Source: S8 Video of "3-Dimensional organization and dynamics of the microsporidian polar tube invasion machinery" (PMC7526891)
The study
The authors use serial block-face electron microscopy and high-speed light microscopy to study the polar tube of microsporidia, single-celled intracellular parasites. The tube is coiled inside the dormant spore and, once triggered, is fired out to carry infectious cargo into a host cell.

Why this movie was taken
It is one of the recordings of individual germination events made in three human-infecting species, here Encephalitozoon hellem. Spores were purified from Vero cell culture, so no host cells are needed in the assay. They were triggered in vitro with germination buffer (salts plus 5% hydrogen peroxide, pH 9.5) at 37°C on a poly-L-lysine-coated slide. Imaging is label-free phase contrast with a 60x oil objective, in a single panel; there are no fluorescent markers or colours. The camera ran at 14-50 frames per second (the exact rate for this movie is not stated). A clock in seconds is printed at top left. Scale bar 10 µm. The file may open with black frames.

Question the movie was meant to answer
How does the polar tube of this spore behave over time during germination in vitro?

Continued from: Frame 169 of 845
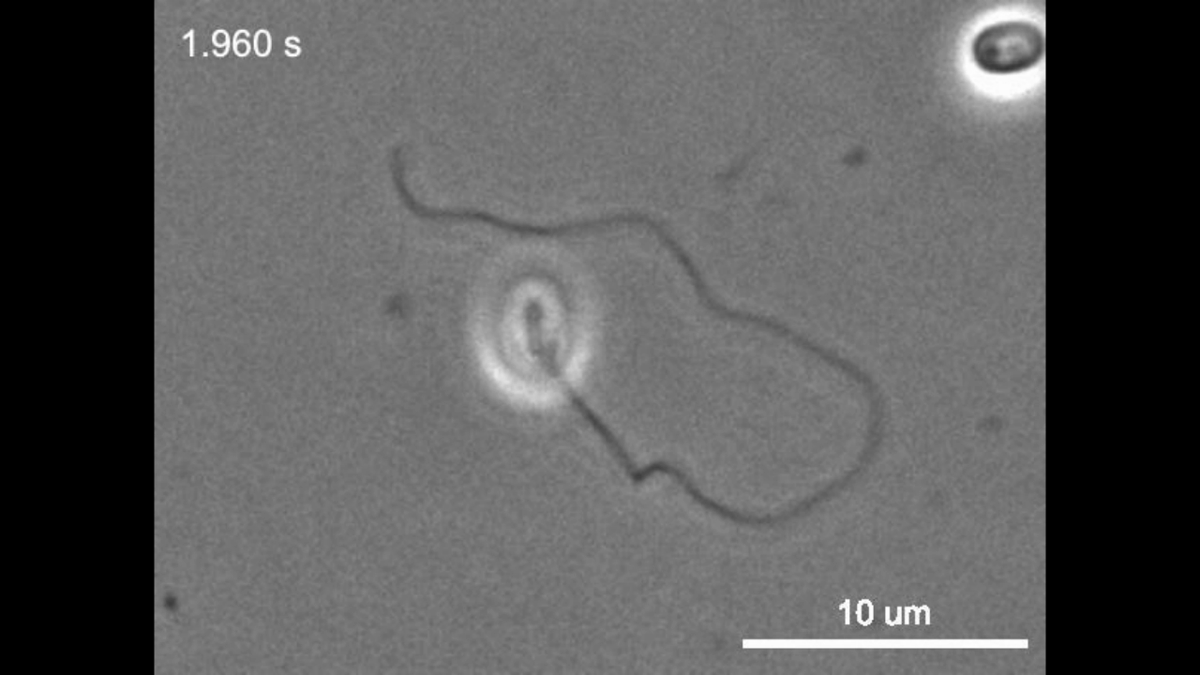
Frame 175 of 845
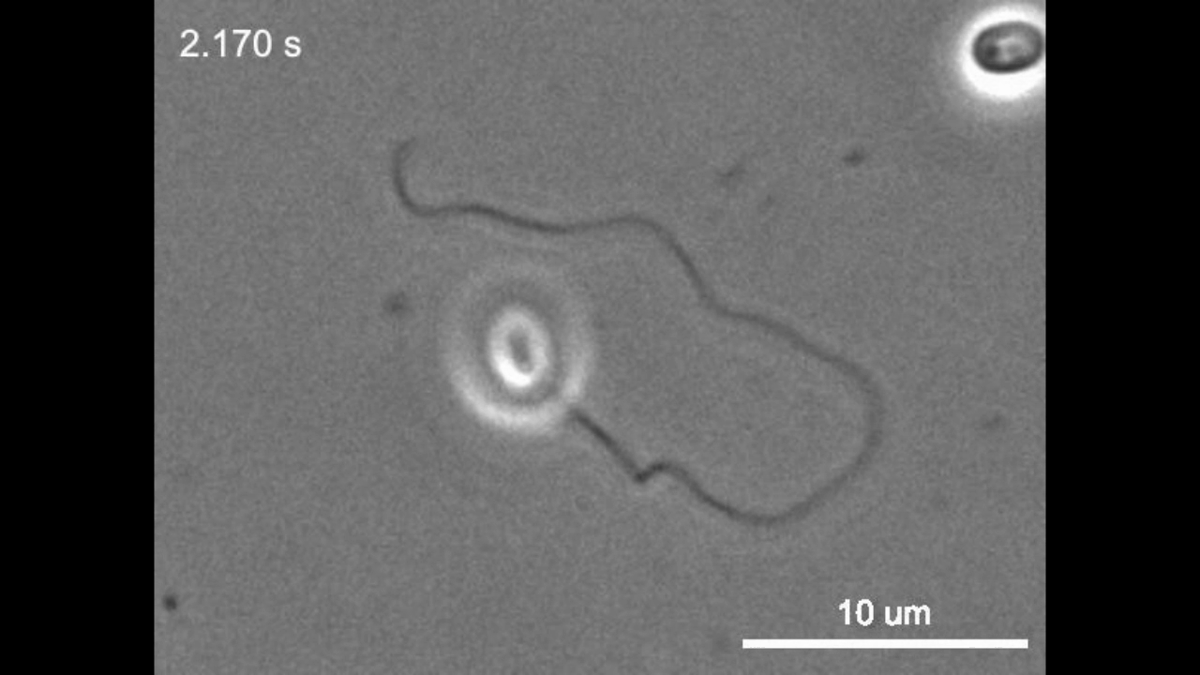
The discharged spore keeps pivoting on the tube it fired, lifting or tilting farther from the focal plane. It barely moves until 2.030 s, shifts about 0.5–0.8 µm by 2.100 s, then slows, for roughly 1 µm over the whole 0.21 s. Its rings widen and the tube base fades inside them, while the segment leading to the cusp swings by about 10° and looks slightly shorter, consistent with tilting out of plane.

The cusp stays nearly fixed, supporting the hinge proposed earlier. Such uneven motion fits a loosely tethered body. Thermal motion may contribute over the full interval, but the quickest step is still large for it, so elastic relaxation or local flow probably helps.

Beyond the cusp the large loop holds its shape, and only the distal end flexes, its tip curling slightly. Any added length is within tracing error, so 0.21 s is too short to tell slow extension from a pause. No sporoplasm emerges, and defocus now hides whether cargo remains in the spore.

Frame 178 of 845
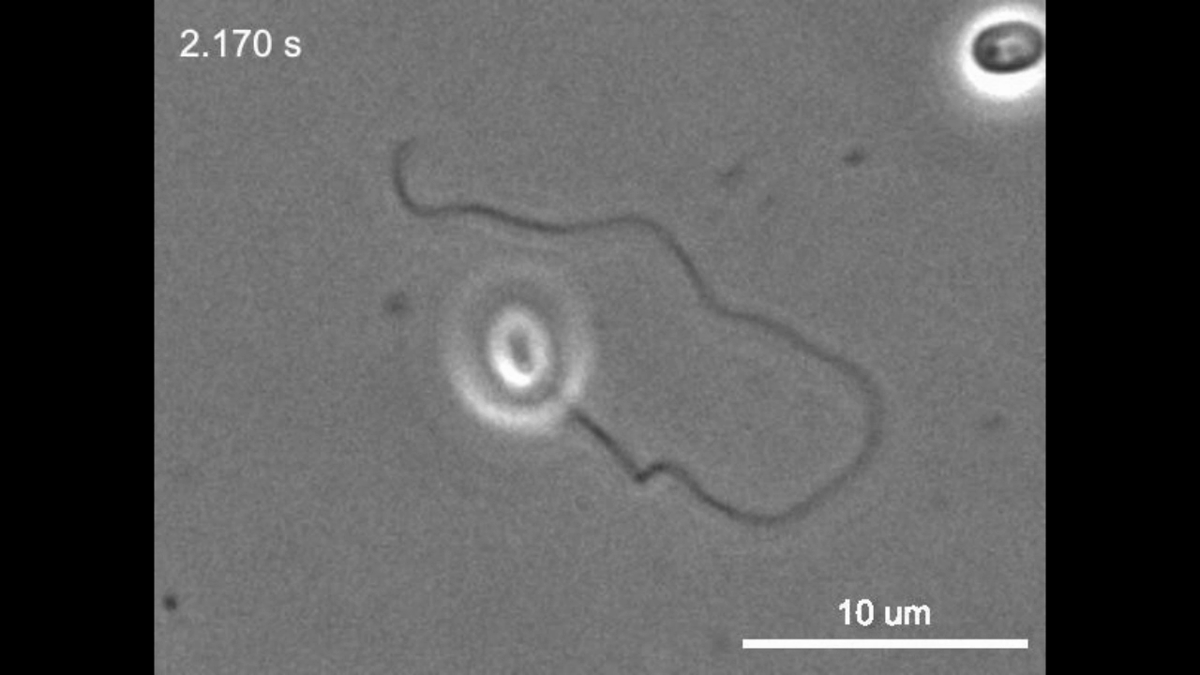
The *E. hellem* spore and its fired tube show no new behaviour, because the clock holds at 2.170 s and the same recorded moment is being repeated. The unchanged cusp, distal loop and curled tip therefore do not show that the tube has stiffened or that extension has stopped.

At this moment the spore has deployed a long tube, roughly 37 µm when last measured, yet no sporoplasm droplet is visible at its tip. If this is the failed step named in the title, the failure lies in cargo delivery, or in a late stage of extension, rather than in rupture of the apex or initial firing. A jam at the cusp or too little remaining pressure are both still possible. Neither can be tested here, since the spore is out of focus and any cargo inside it or the tube is unresolved.

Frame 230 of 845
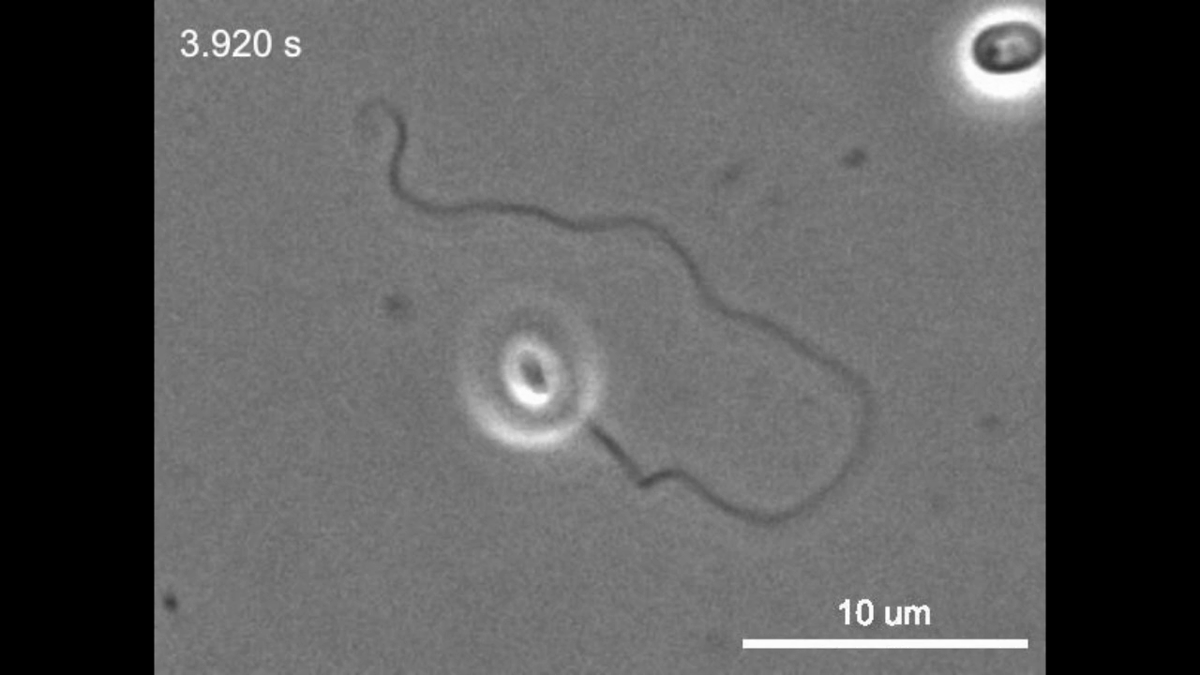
The polar tube is still advancing slowly. About 2–3 µm of new visible tube appears at the distal end, most of it by about 3.15 s, with little more by 3.920 s. Weak residual pressure driving eversion is the likely cause, although some of this gain may be tube returning to focus.

The newest stretch first hooks inward by 2.520 s, then swings outward and recurves the opposite way, while the older loop moves only slightly. This fits a flexible free tip behind which the tube is more restrained.

The spore shifts about 1 µm, mostly by 2.520 s, and its distance to the cusp looks shorter, as expected if it tips further out of plane. Its narrowing, re-elongating rings then suggest a partial return. The cusp opens a little and shifts slightly, so that hinge is compliant. The faint terminal curl shows no distinct sporoplasm droplet, leaving cargo delivery unproven.

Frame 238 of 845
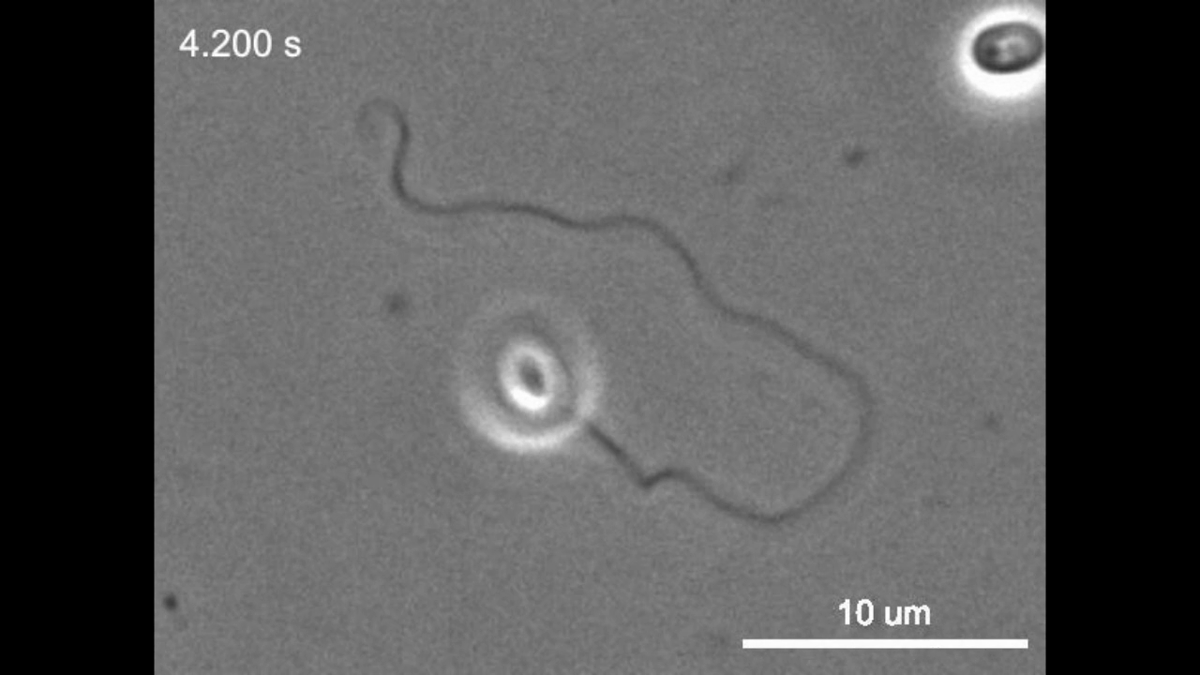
The fired tube and its spore have settled into a near-standstill. From 3.920 to 4.200 s the faint terminal curl neither advances nor opens measurably, so any continuing eversion is probably below about 1–2 µm/s. That fits a spore whose driving pressure is almost spent, though 0.28 s is too short to tell a pause from a final stop.

The spore body only jitters, by about 0.2 µm or less, and its rings keep their size, so it is not tipping further. A free body this size should wander about half a micrometre in that time, so the tube, or a contact with the slide, is probably restraining it. This quiet also makes thermal motion alone a poorer explanation for the earlier abrupt swings. The cusp and loop hold their shape, with only slight flexing near the distal bend. No sporoplasm appears at the tip, and the spore remains too defocused to show retained cargo.

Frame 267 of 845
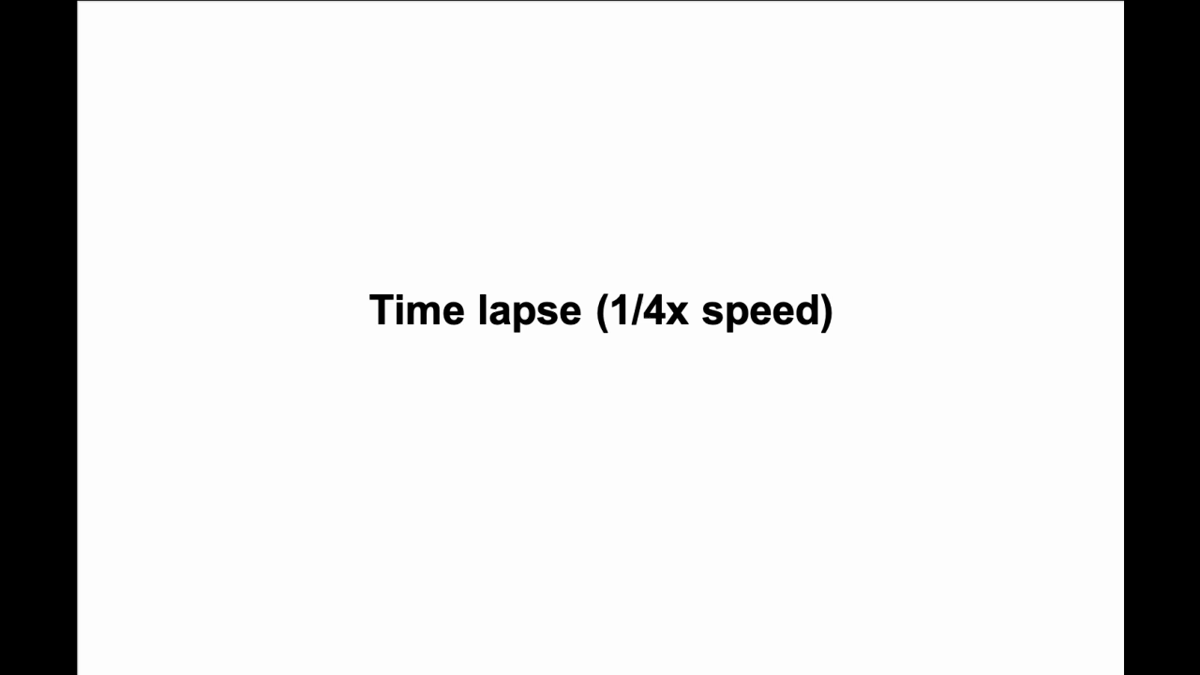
The *E. hellem* spore reaches 4.270 s, the last time seen before the title card, with its tube deployed and no sporoplasm visible at the tip. Over the final 0.070 s the cusp, the large loop and the spore's rings hold, and the distal bend flexes only slightly, so the near-standstill continues. The apex opened and roughly 40 µm of tube came out, but delivery was not seen. That fits the title's "incomplete germination", though a faint, defocused tip and a record of just over 4 s cannot exclude unseen or later release. Low residual pressure and a jam in the lumen both remain possible.

The card announces quarter-speed playback, presumably of this same event rather than a second spore firing. Slowing it adds no time resolution, since images seem to remain about 70 ms apart, but it may help to compare the loss of the posterior remnant with the slowing of the tube.

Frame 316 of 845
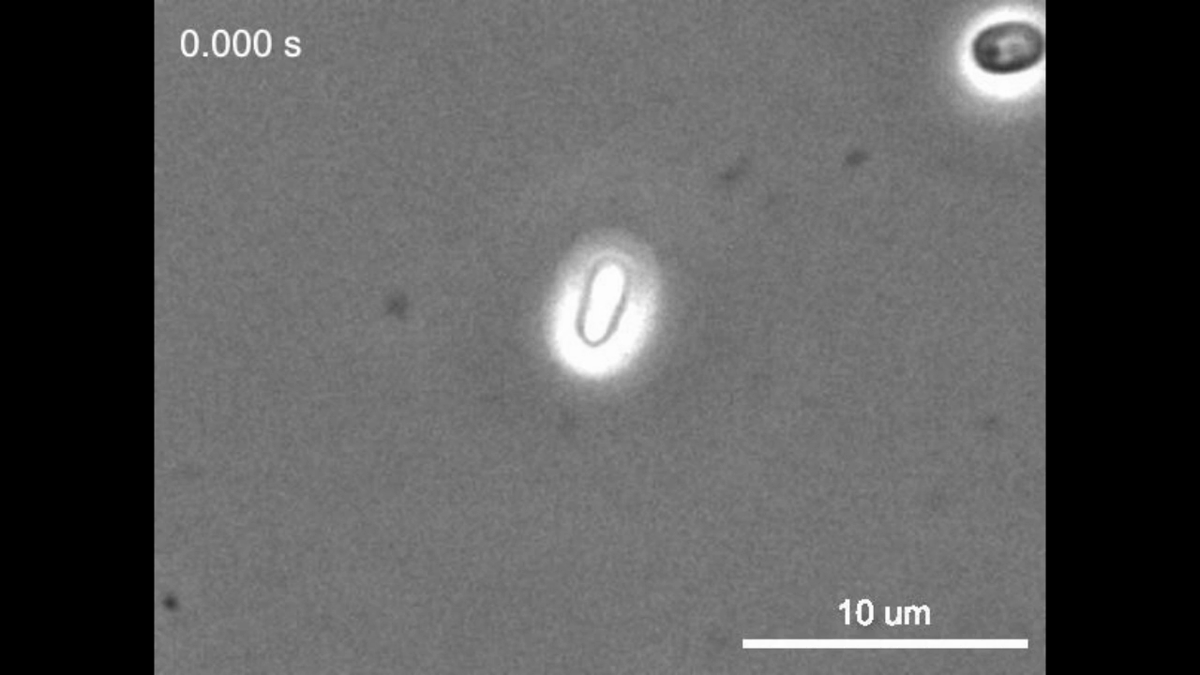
The replay returns to the same *E. hellem* spore before firing: the clock is back at 0.000 s, and the spore, its dark neighbour and the surrounding specks match the first showing. The spore has not recovered or reloaded its tube, and this is not a second germination.

Knowing the outcome makes this starting state more informative. The spore that will fire without visible delivery is uniformly phase-bright, smooth-edged and about 3 µm long, so it had not grossly leaked or lost its dense contents beforehand. Its failure therefore probably arises during or after discharge, or from a defect too small for phase contrast, such as slightly low pressure or badly placed cargo.

The neighbour's dark, mottled interior resembles this spore's own look soon after firing. That modestly favours a neighbour that has already lost its contents, although the absence of a visible tube still leaves death or damage possible.

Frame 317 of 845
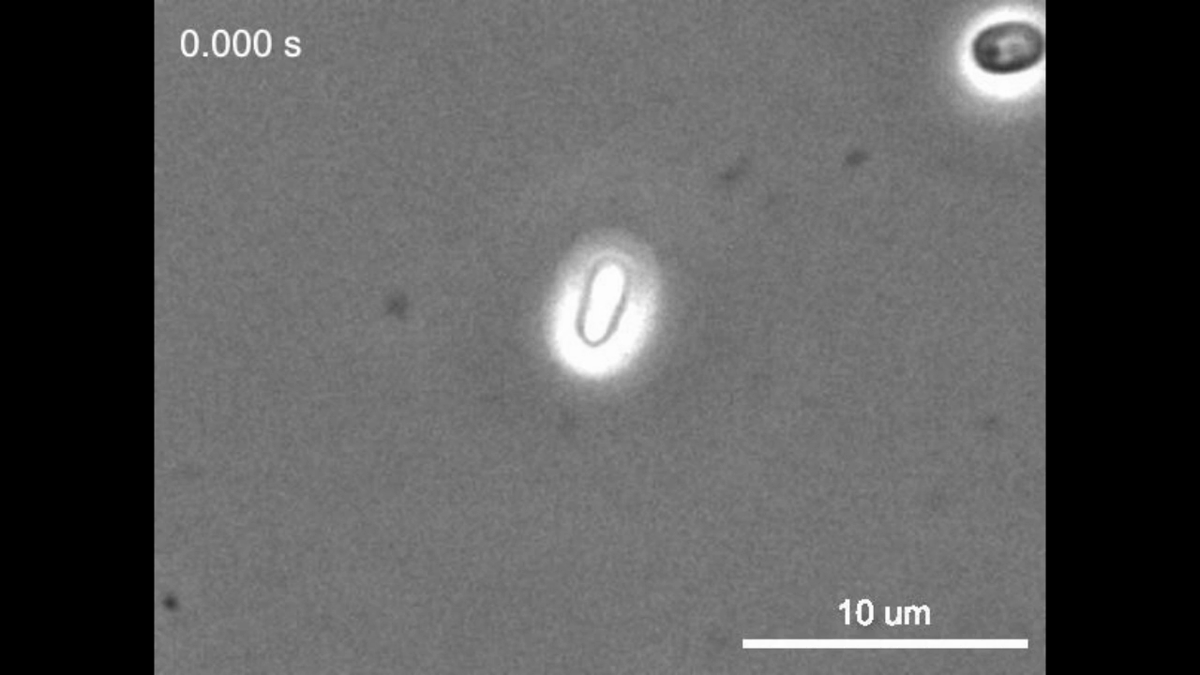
The *E. hellem* spore shows no new behaviour, because the clock still reads 0.000 s and quarter-speed playback is holding the same recorded moment. Its phase-bright body, intact outline and lack of an external tube therefore say nothing further about how stable the dormant state is, or whether pressure is rising behind the coat.

From the first showing, this spore is within about 0.2 s of apical rupture, yet it has no visible bulge or loss of refractility at either end. Any priming for discharge, such as water entry or weakening of the apex, is thus either too subtle for phase contrast or still to come.

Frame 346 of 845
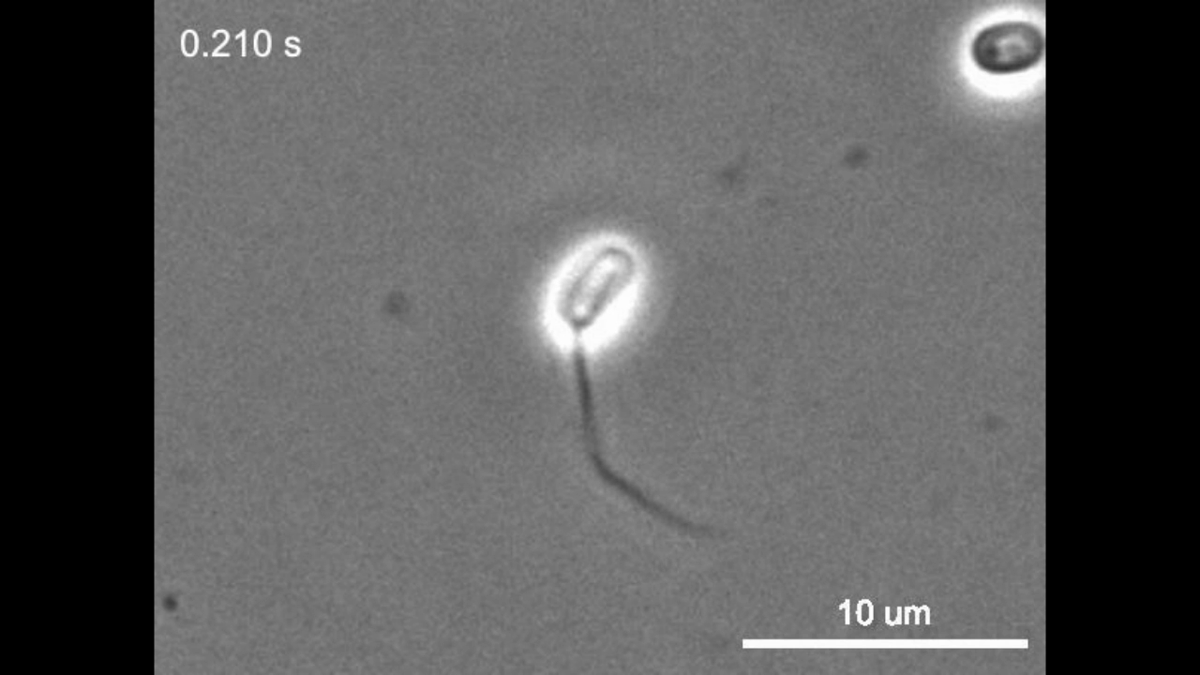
The *E. hellem* spore goes from loaded to firing within one recorded step. At 0.140 s its coat still holds, with no swelling, bulge or dimming. By 0.210 s the apex has opened and about 10 µm of tube is out, already bent midway. The mean speed is therefore at least about 140 µm/s, so the fast phase begins almost at rupture with no visible slow start.

The spore has also lost much of its refractility, yet keeps its length of about 3 µm. A tube 0.1–0.2 µm wide and 10 µm long would hold less than a tenth of the spore's volume, so cargo entering it could hardly explain this dimming. Rapid water entry or leakage through the opened apex is more likely. A pale axial streak and a bright apical spot remain, but neither can be identified as cargo.

The body turns by about 20° and its centre shifts by about 0.6 µm, probably by recoil or drag on the tube.

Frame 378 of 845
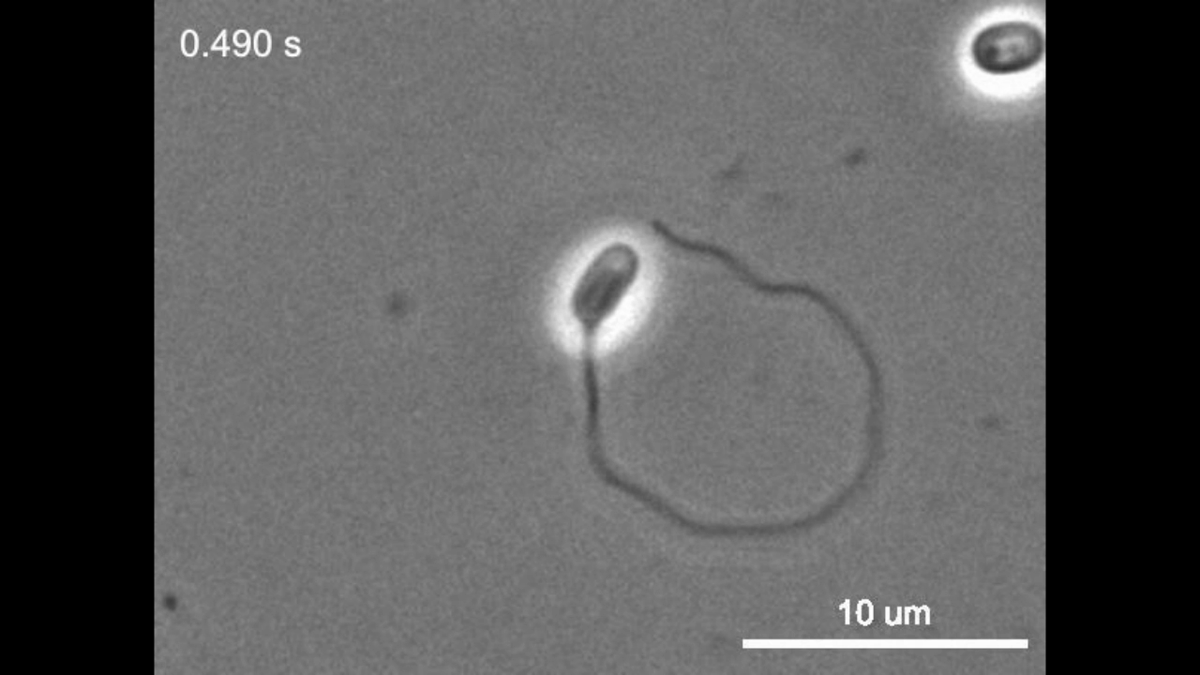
The spore spends most of its firing drive here, and its tube goes from fast extension to near-stall. The tube grows from about 10 µm at 0.210 s to 20 µm at 0.280 s and 26 µm at 0.350 s, then reaches only about 29 µm by 0.490 s, a mean of roughly 20 µm/s over the last 0.14 s.

The spore dims from the apex backward as the tube slows. Its apical half is already dark at 0.280 s while a posterior remnant is still bright, and that remnant falls to about half its contrast by 0.350 s and nearly to background by 0.490 s. Water entering near the opened apex, or contents being drawn forward, could produce this order, though a tilted spore could mimic it. The pale posterior patch that persists may be the vacuole.

Until 0.420 s the proximal loop holds still while new tube appears beyond it, again favouring eversion at the tip. By 0.490 s the distal tube has swept inward while the spore shifts and the first bend softens, suggesting recoil or flow. No sporoplasm is visible at the tip.

